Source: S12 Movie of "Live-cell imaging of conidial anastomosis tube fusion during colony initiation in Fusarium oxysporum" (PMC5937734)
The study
The authors work out culture conditions for the plant-pathogenic fungus Fusarium oxysporum f. sp. lycopersici and use live-cell imaging to study young germlings grown from microconidia (small asexual spores). Germlings can form germ tubes and also conidial anastomosis tubes (CATs), cell protrusions through which germlings can fuse.

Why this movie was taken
It is part of a set following different organelles in germlings. The strain is probably wild-type 4287, the default in the study. Vacuoles are stained with the dye cDFFDA (green), overlaid on the grey transmitted-light image. Cells are in liquid 1% potato dextrose broth with 25 mM NaNO3, at room temperature, on the glass of a slide chamber. Single panel, confocal microscope, one image every 3 min; the printed clock runs from 0 to 1 h 42 min (the caption says 1 h 12 min). Scale bar 10 µm. Time since inoculation is not stated.

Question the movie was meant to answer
How do the shape and position of vacuoles change over time in the germlings, and do vacuoles stay within one germling or pass between connected ones?

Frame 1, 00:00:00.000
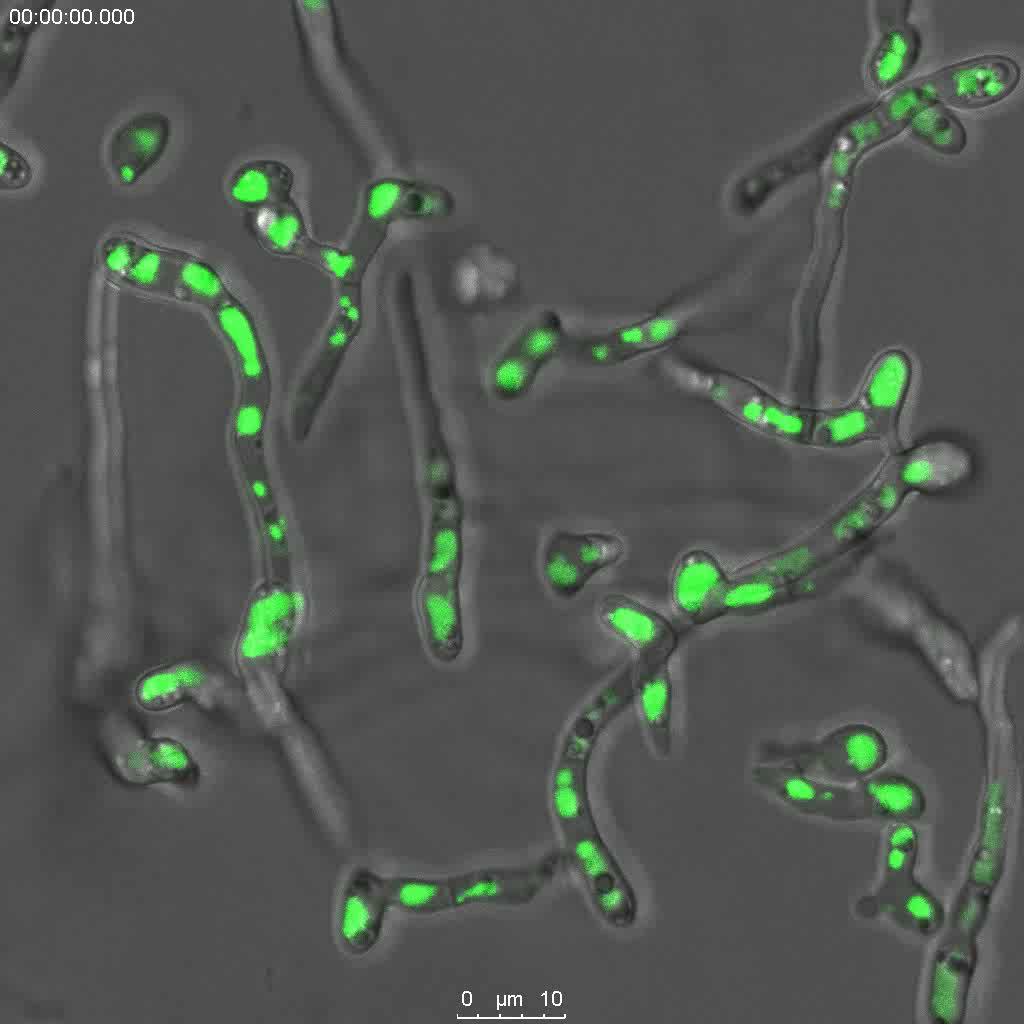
The germlings are young Fusarium colonies in the making: each microconidium spends its reserves to push out a germ tube, and some may also make CATs, through which two germlings can fuse and share cytoplasm. Their vacuoles are acidic compartments that, in fungi generally, store amino acids, phosphate and ions, break down cell material, and fill volume, so a tube can lengthen without making cytoplasm at the same rate. cDFFDA is a non-fluorescent ester; esterases cleave it, and the charged product stays trapped in the vacuole lumen, so its signal maps vacuole shape and position. The movie asks whether vacuoles merge, divide or move, and whether any cross between connected germlings.

Germination is well under way. Most spore bodies hold one or two large vacuoles, while the long bent germling carries a row of rounded and elongated ones that nearly fill the tube's width, with small ones between. Several tapered tube ends lack labelled vacuoles, as expected if cytoplasm and secretory vesicles occupy a growing apex, though some tubes leave the focal plane. Several germlings touch or appear joined, and a septum seems to divide one of them. A still image cannot show whether these contacts are open, so fusion remains unproven here.

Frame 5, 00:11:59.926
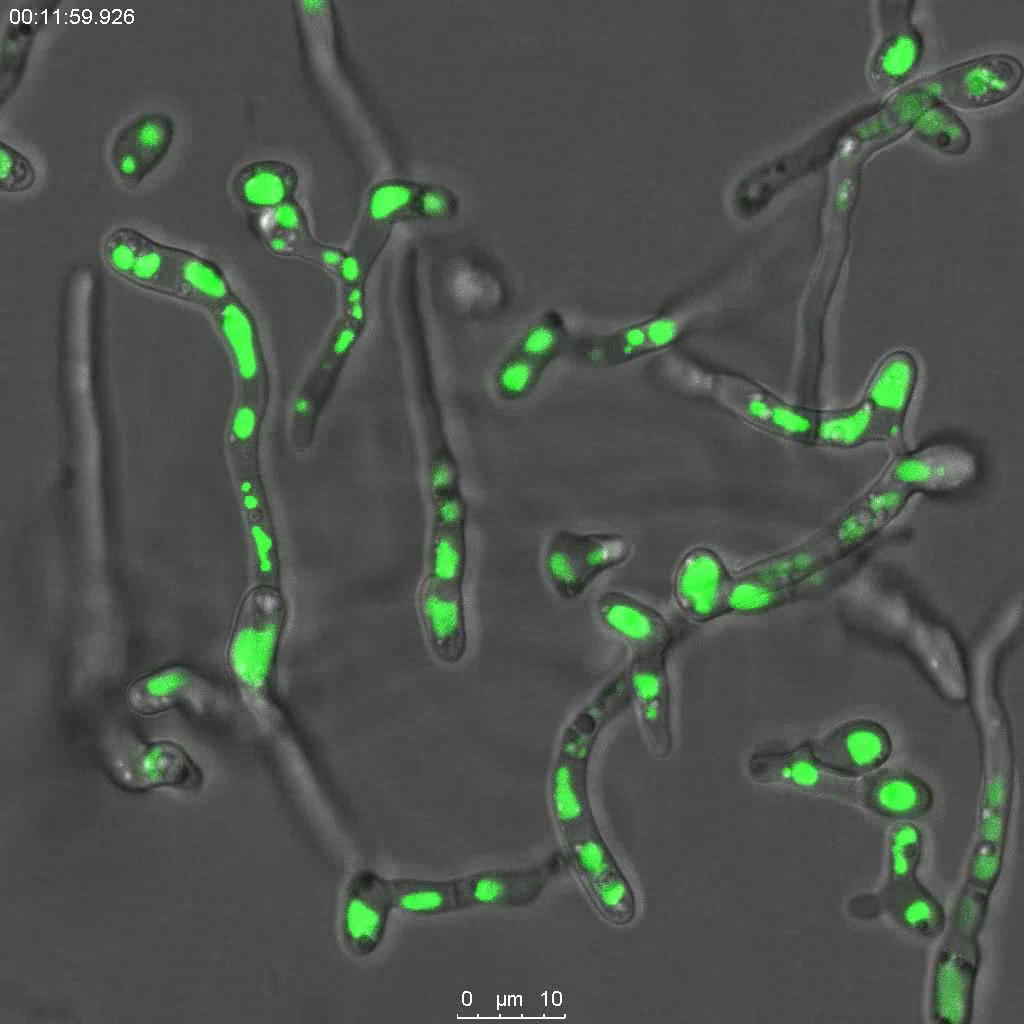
The germlings are rearranging their vacuoles within minutes, fastest near spore bodies and in narrow tubes. In the long bent germling, the large vacuole in the spore body draws back from the tube neck. Over the same minutes the few small vacuoles just beyond the neck become a chain of beads, then mostly one elongated body with two small ones beside it. That sequence suggests vacuoles joining, although beads touching below optical resolution would look the same. Spore vacuole content may have fed the chain, but no vacuole is caught crossing the neck, where a septum could lie. The large vacuoles farther along barely move, so the tube's contents are not flowing in bulk; local transport on microtubules or actin is more likely.

In the forked germling, a small vacuole now sits close behind a tube end that lacked one, so that region is not permanently vacuole-free, though sharper focus may contribute. No vacuole visibly passes between germlings.

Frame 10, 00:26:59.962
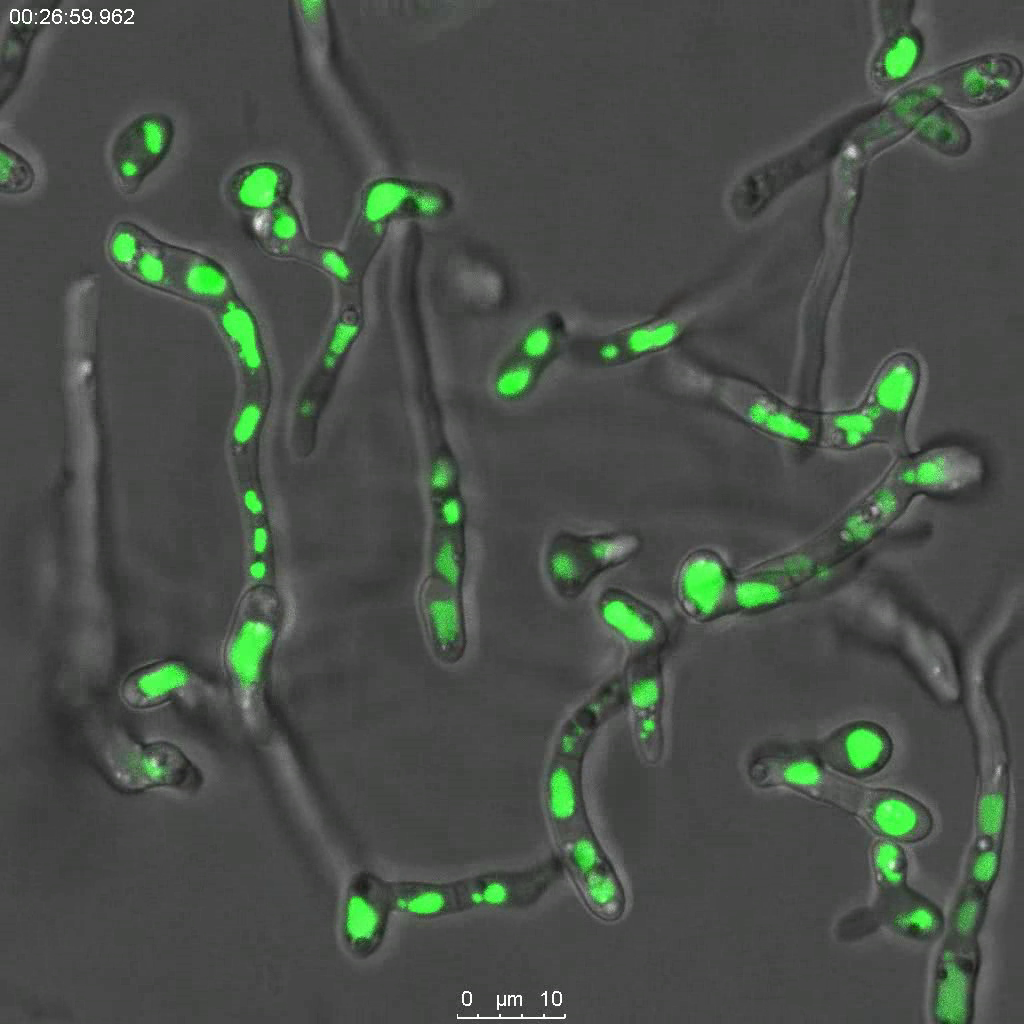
The germlings keep remodelling their vacuoles in both directions, so joining and dividing seem to run side by side. Near the spore neck of the long bent germling, the elongated vacuole sends a thin tubule to the neck, which is gone three minutes later. The body then beads and ends as separate rounded vacuoles, so the joining suggested earlier was at best temporary. The tubule is not seen to enter the spore, leaving a septum possible. Farther along, a large vacuole pinches into two touching lobes and looks single again three minutes later.

In the forked germling, by contrast, small vacuoles at the fork give way to fewer, longer ones, as expected from fusion. Probably motors on the cytoskeleton pull tubules out, while membrane fission and fusion machinery sets vacuole number; neither is labelled here.

Growth is slow: a few tube ends advance by roughly a micrometre. No vacuole visibly passes between germlings.

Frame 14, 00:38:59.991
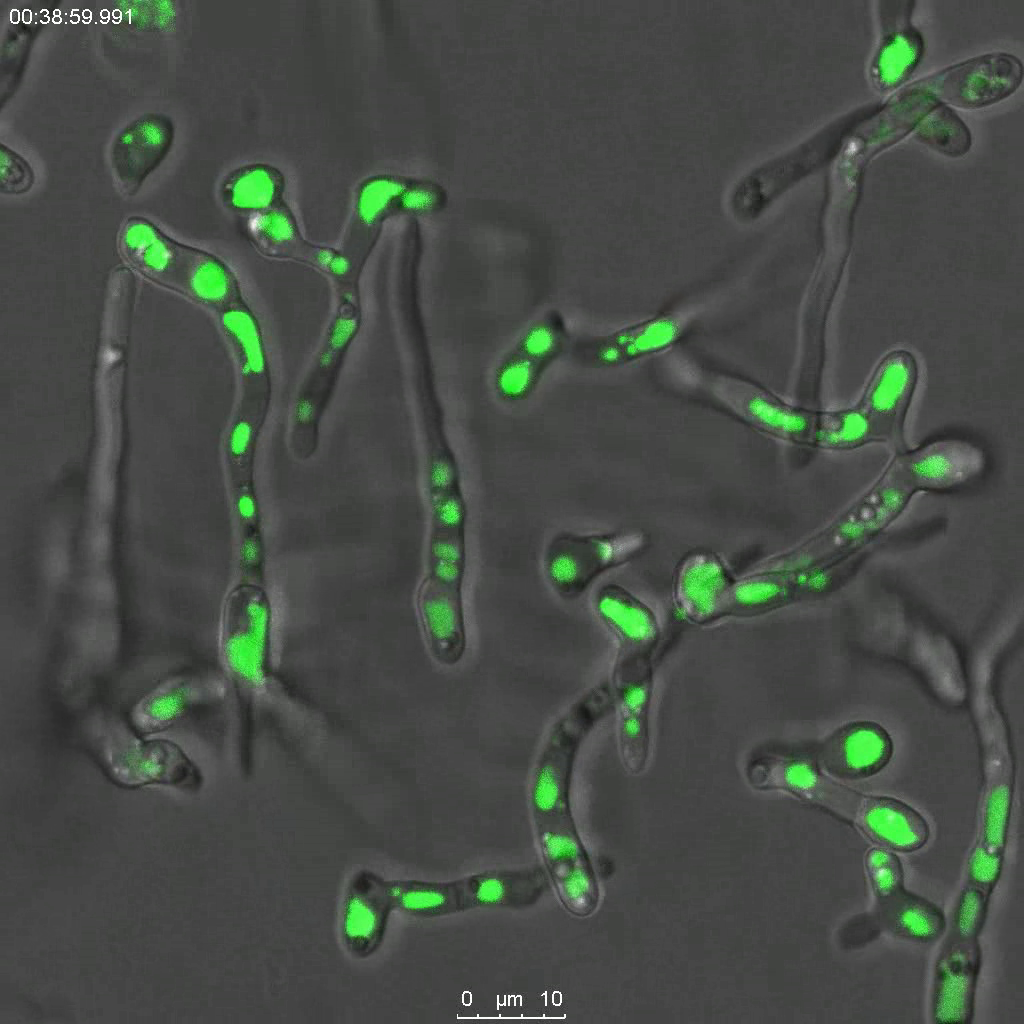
The germlings keep dividing and joining vacuoles, and some changes now last. In the straight-tubed germling, a wedge-shaped vacuole beside the spore stretches, then becomes two rounded bodies that stay apart for at least six minutes, as expected from fission. In the long bent germling, two vacuoles near the neck form one rod, then separate; the one nearest the spore fades, by losing dye or leaving focus. The spore vacuole meanwhile extends an arm toward the neck without visibly crossing it.

Several germlings also shift passively, mostly within one three-minute step, too abruptly for growth. Tubes that seemed to reach the forked germling and link the bent germling to the one below it swing out of view, so these were probably overlaps rather than fusions. A tube end also emerges beyond the curved germling, suggesting that tube merely crosses it. Another tube swings against the bent germling's far end, but contact alone does not show fusion. No vacuole visibly passes between germlings.

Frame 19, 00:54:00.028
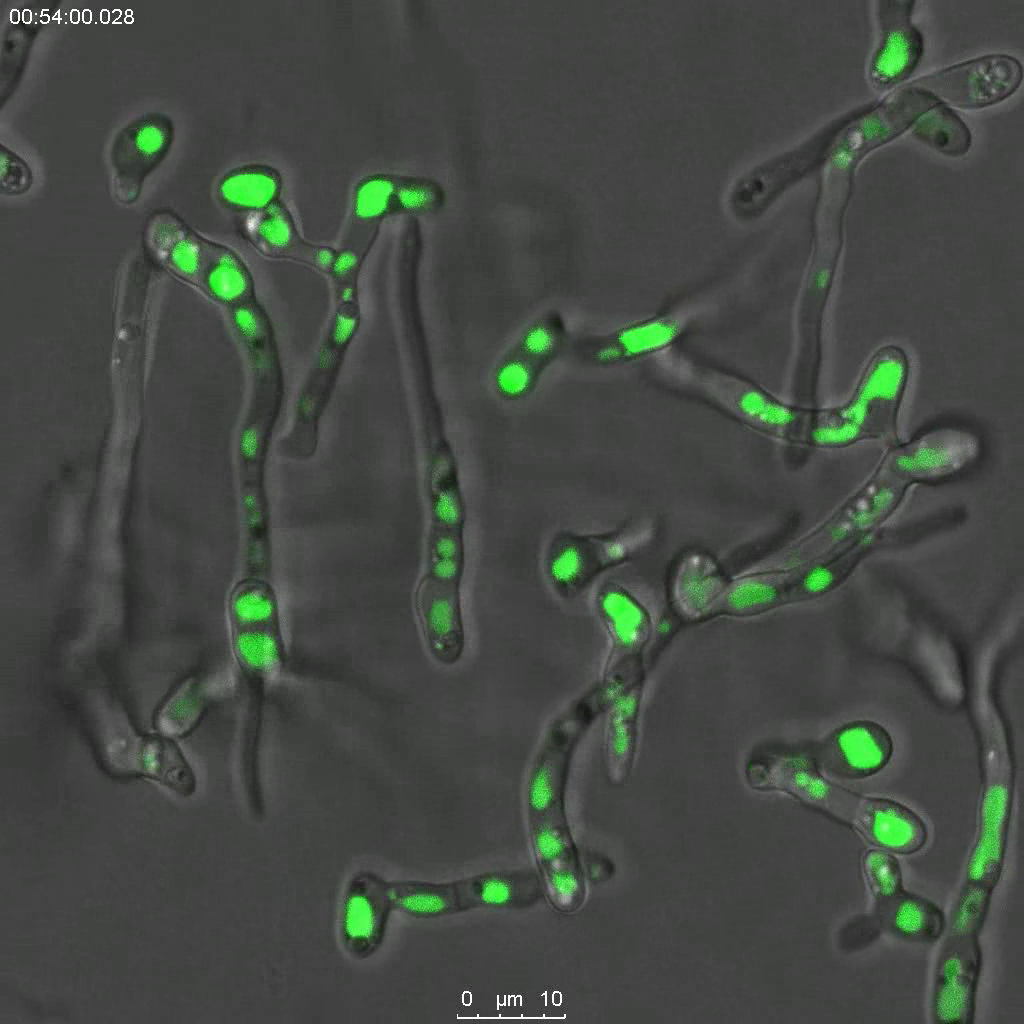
The germlings now make several longer-lasting changes in vacuole number, in both directions. In the long bent germling, the large spore vacuole narrows at its waist, then becomes two bodies that stay apart for at least six minutes, as expected from fission. Elsewhere joining prevails: in the germling at the field's edge, two neighbouring tube vacuoles become one long body that persists. In another germling, the spore vacuole now appears continuous with the tube vacuole through the neck, so this neck is probably open, although overlap could mimic a connection.

The isolated spore near the bent germling's far end is germinating: a short tube bulges from its narrow end, and its two vacuoles give way to one in the spore body, so the young tube starts almost vacuole-free.

The bent germling's elongated vacuole dims to a small remnant. Because this germling also shifts sideways, focus loss is as likely as fragmentation.

The unlabelled tube moves with the bent germling's end, by adhesion or shared drift. The forked germling's tube end widens toward the bent germling, possibly a change in growth direction. The thin tube below the bent germling's spore gains about 4 µm of visible length, consistent with tip growth. No vacuole visibly passes between germlings.

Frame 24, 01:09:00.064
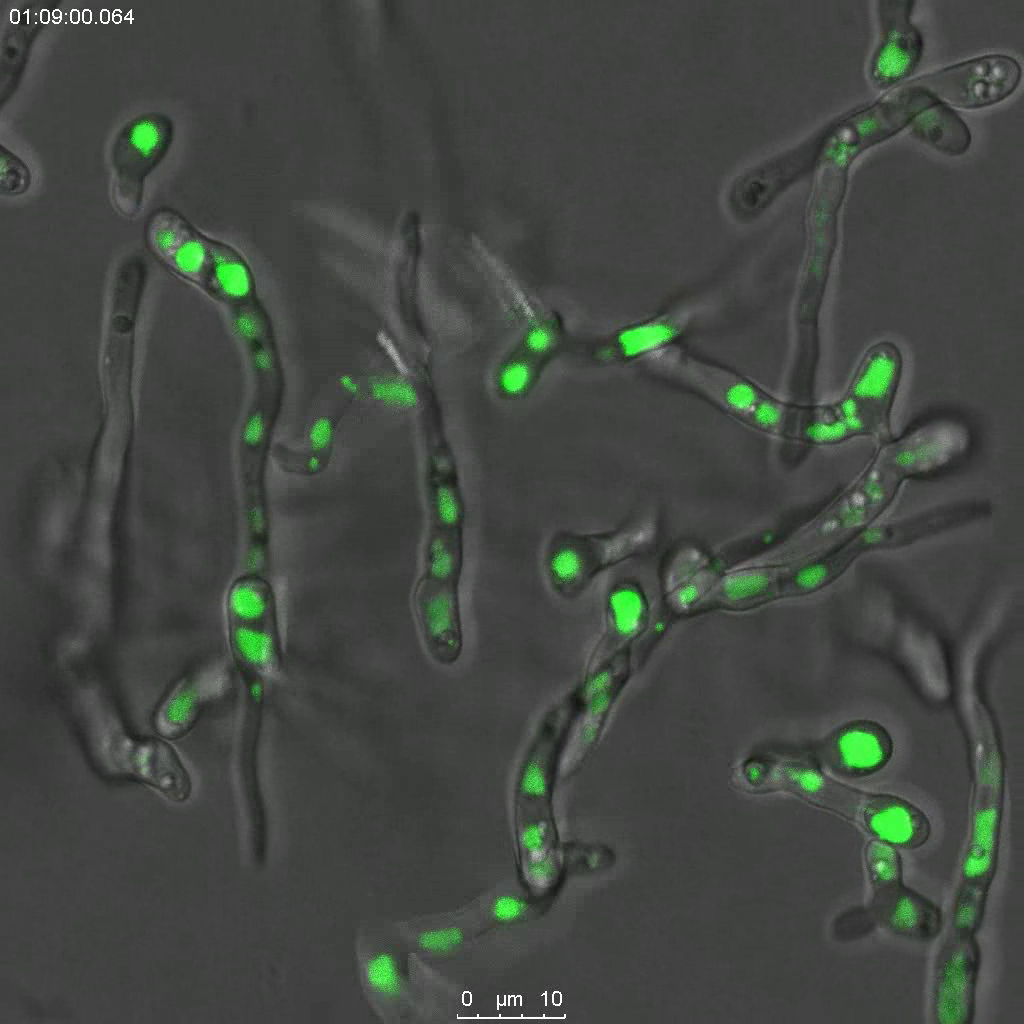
The forked germling has probably made a CAT that homes to and holds onto the long bent germling. Its tube end, already swollen on that side, turns and extends the last micrometre or so, reaching the bent germling's flank by about 63 min. A small vacuole enters the new tip at 60–63 min but then draws back to the bend, leaving the tip without visible vacuoles. When the forked germling's spore end is displaced abruptly, probably by passive drift, the tip stays in place, which suggests wall adhesion. Fusion would also need a dissolved wall and an open pore; neither is visible, and no vacuole crosses.

The displacement also exposes the straight-tubed germling's free end, so its apparent junction with the forked germling was an overlap. The unlabelled tube has separated from the bent germling's far end, weakening my earlier suggestion of adhesion there.

The thin tube below the bent germling's spore lengthens by about 4 µm, and a small vacuole appears at its base, as if vacuoles enter only well behind the growing apex. In the straight tube, two neighbouring vacuoles join at 60 min but are two-lobed again within minutes, so this joining does not clearly last.

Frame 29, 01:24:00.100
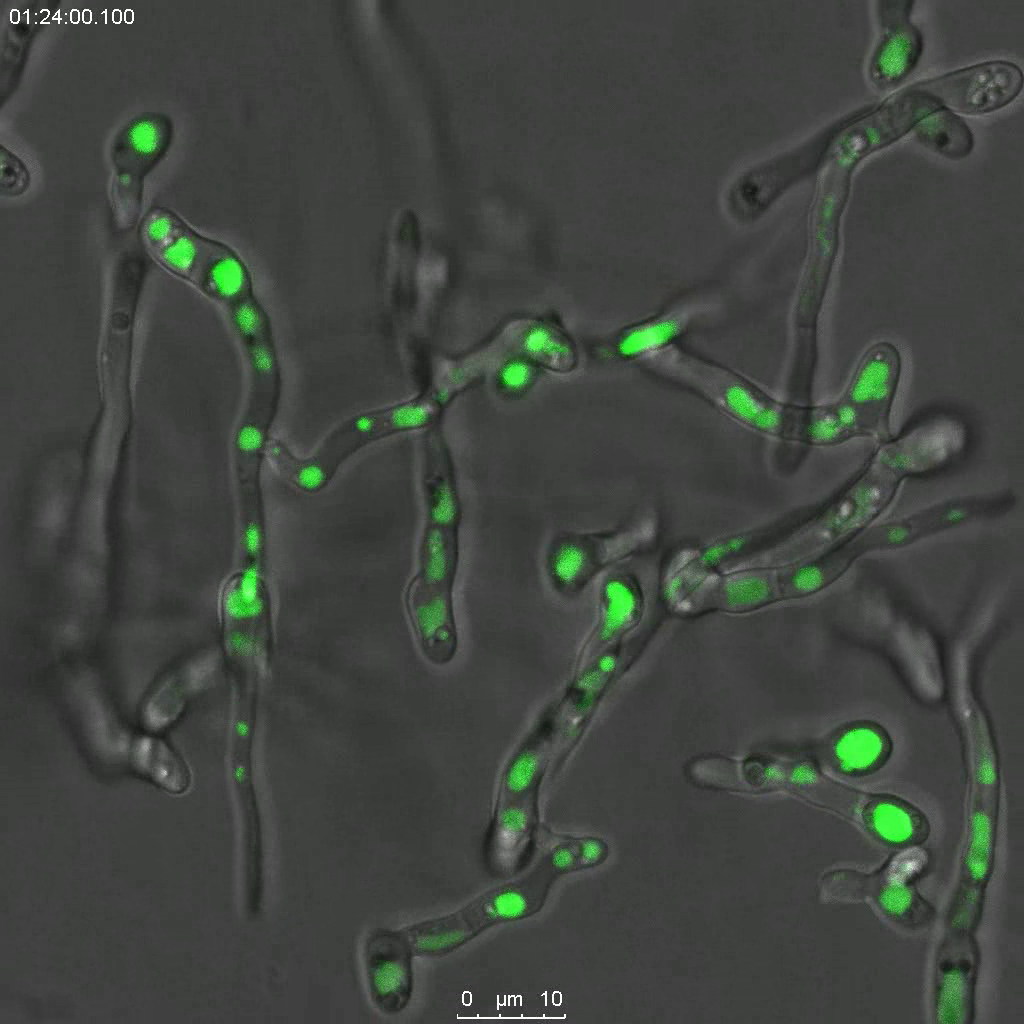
The bent germling is moving vacuoles through its spore toward its newest tube. A tube vacuole lying just outside the spore neck at 75 min slides inward, spans the neck and meets the spore vacuole by 84 min. This makes an open neck more likely, though the tube may simply overlap the spore. Meanwhile the spore's basal vacuole fades to a faint patch. The thin tube at that end gains about 5 µm, roughly 0.3 µm/min, and the small vacuole at its base gives way to two farther along, still more than 13 µm from the tip. The basal vacuole may be feeding the tube, although focus loss could contribute.

The forked germling's spore end moves again, yet its CAT tip stays on the bent germling's flank, strengthening the case for adhesion. Two vacuoles at its bend become one, probably by fusion, and a faint small vacuole appears in the tip, about 1 µm from the contact. None crosses, so an open pore remains unproven.

The germling of the lower paired spore extends its tube by 3–4 µm with a vacuole-free apex. The small germling touching that spore swings away, so that contact was not fusion. The isolated spore's young tube creeps past the bent germling's far end.

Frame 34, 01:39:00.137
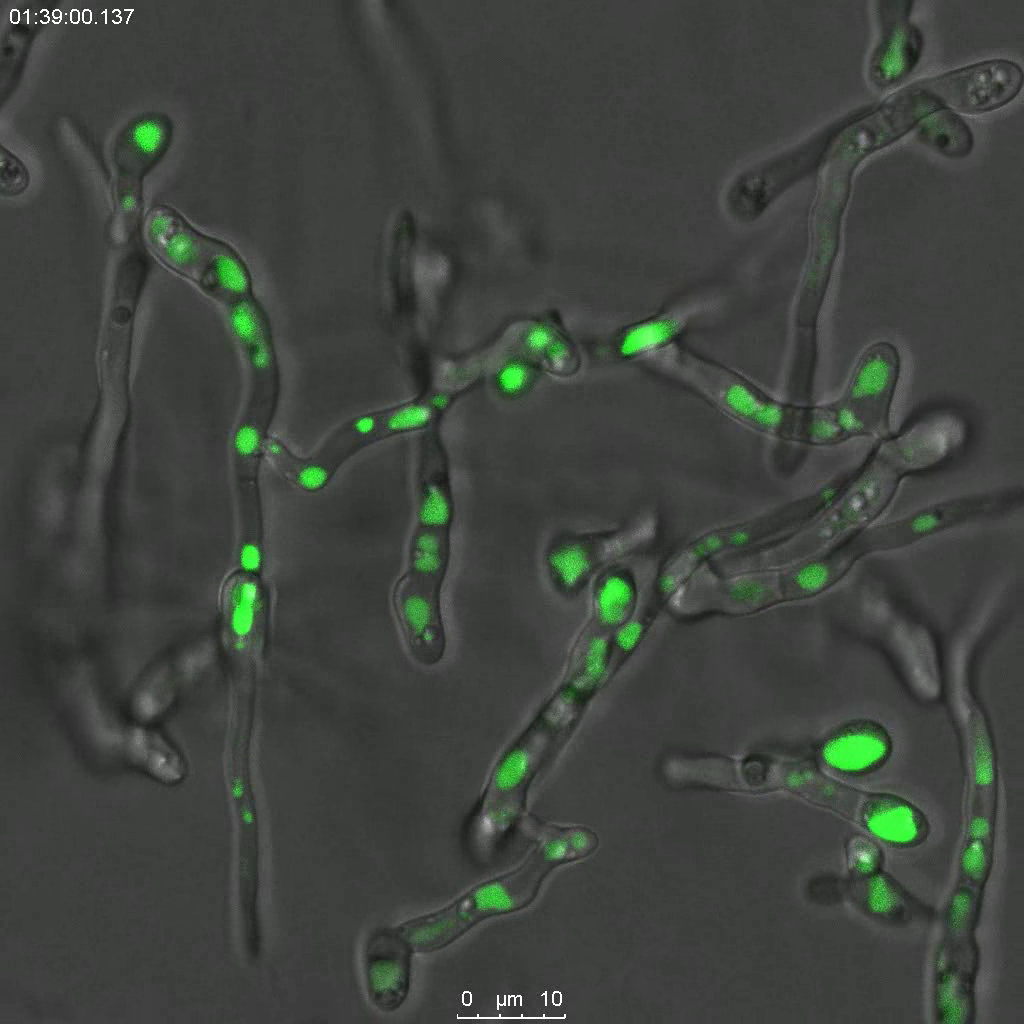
The germlings advance their vacuoles as their tubes grow. The thin tube below the bent germling's spore extends nearly 4 µm, and its two small vacuoles move forward by 4–6 µm, mostly in the second half of the interval. The leading one therefore remains about 13 µm behind the tip, suggesting transport coupled to growth, probably along the cytoskeleton.

At the bent germling's neck, the vacuole that spanned the neck now lies wholly inside the spore as a compact rod, and another tube vacuole rounds up just outside. The rod's lower end trails small beads toward the thin tube, while the basal vacuole disappears, as if content is relayed through the spore. In the straight-tubed germling, the spore and tube vacuoles join across the neck at 90 min and separate within six minutes, so that neck is probably open.

The CAT tip still holds the bent germling's flank. The large vacuoles on either side barely move, but the small one in the tip brightens and advances to within a micrometre of the flank without visibly crossing. A line across the bent germling's tube near the contact becomes clearer, possibly a septum.

Beside the isolated spore, a tube rises into focus and then lengthens steadily by about 2 µm every three minutes, as expected from fast tip growth.

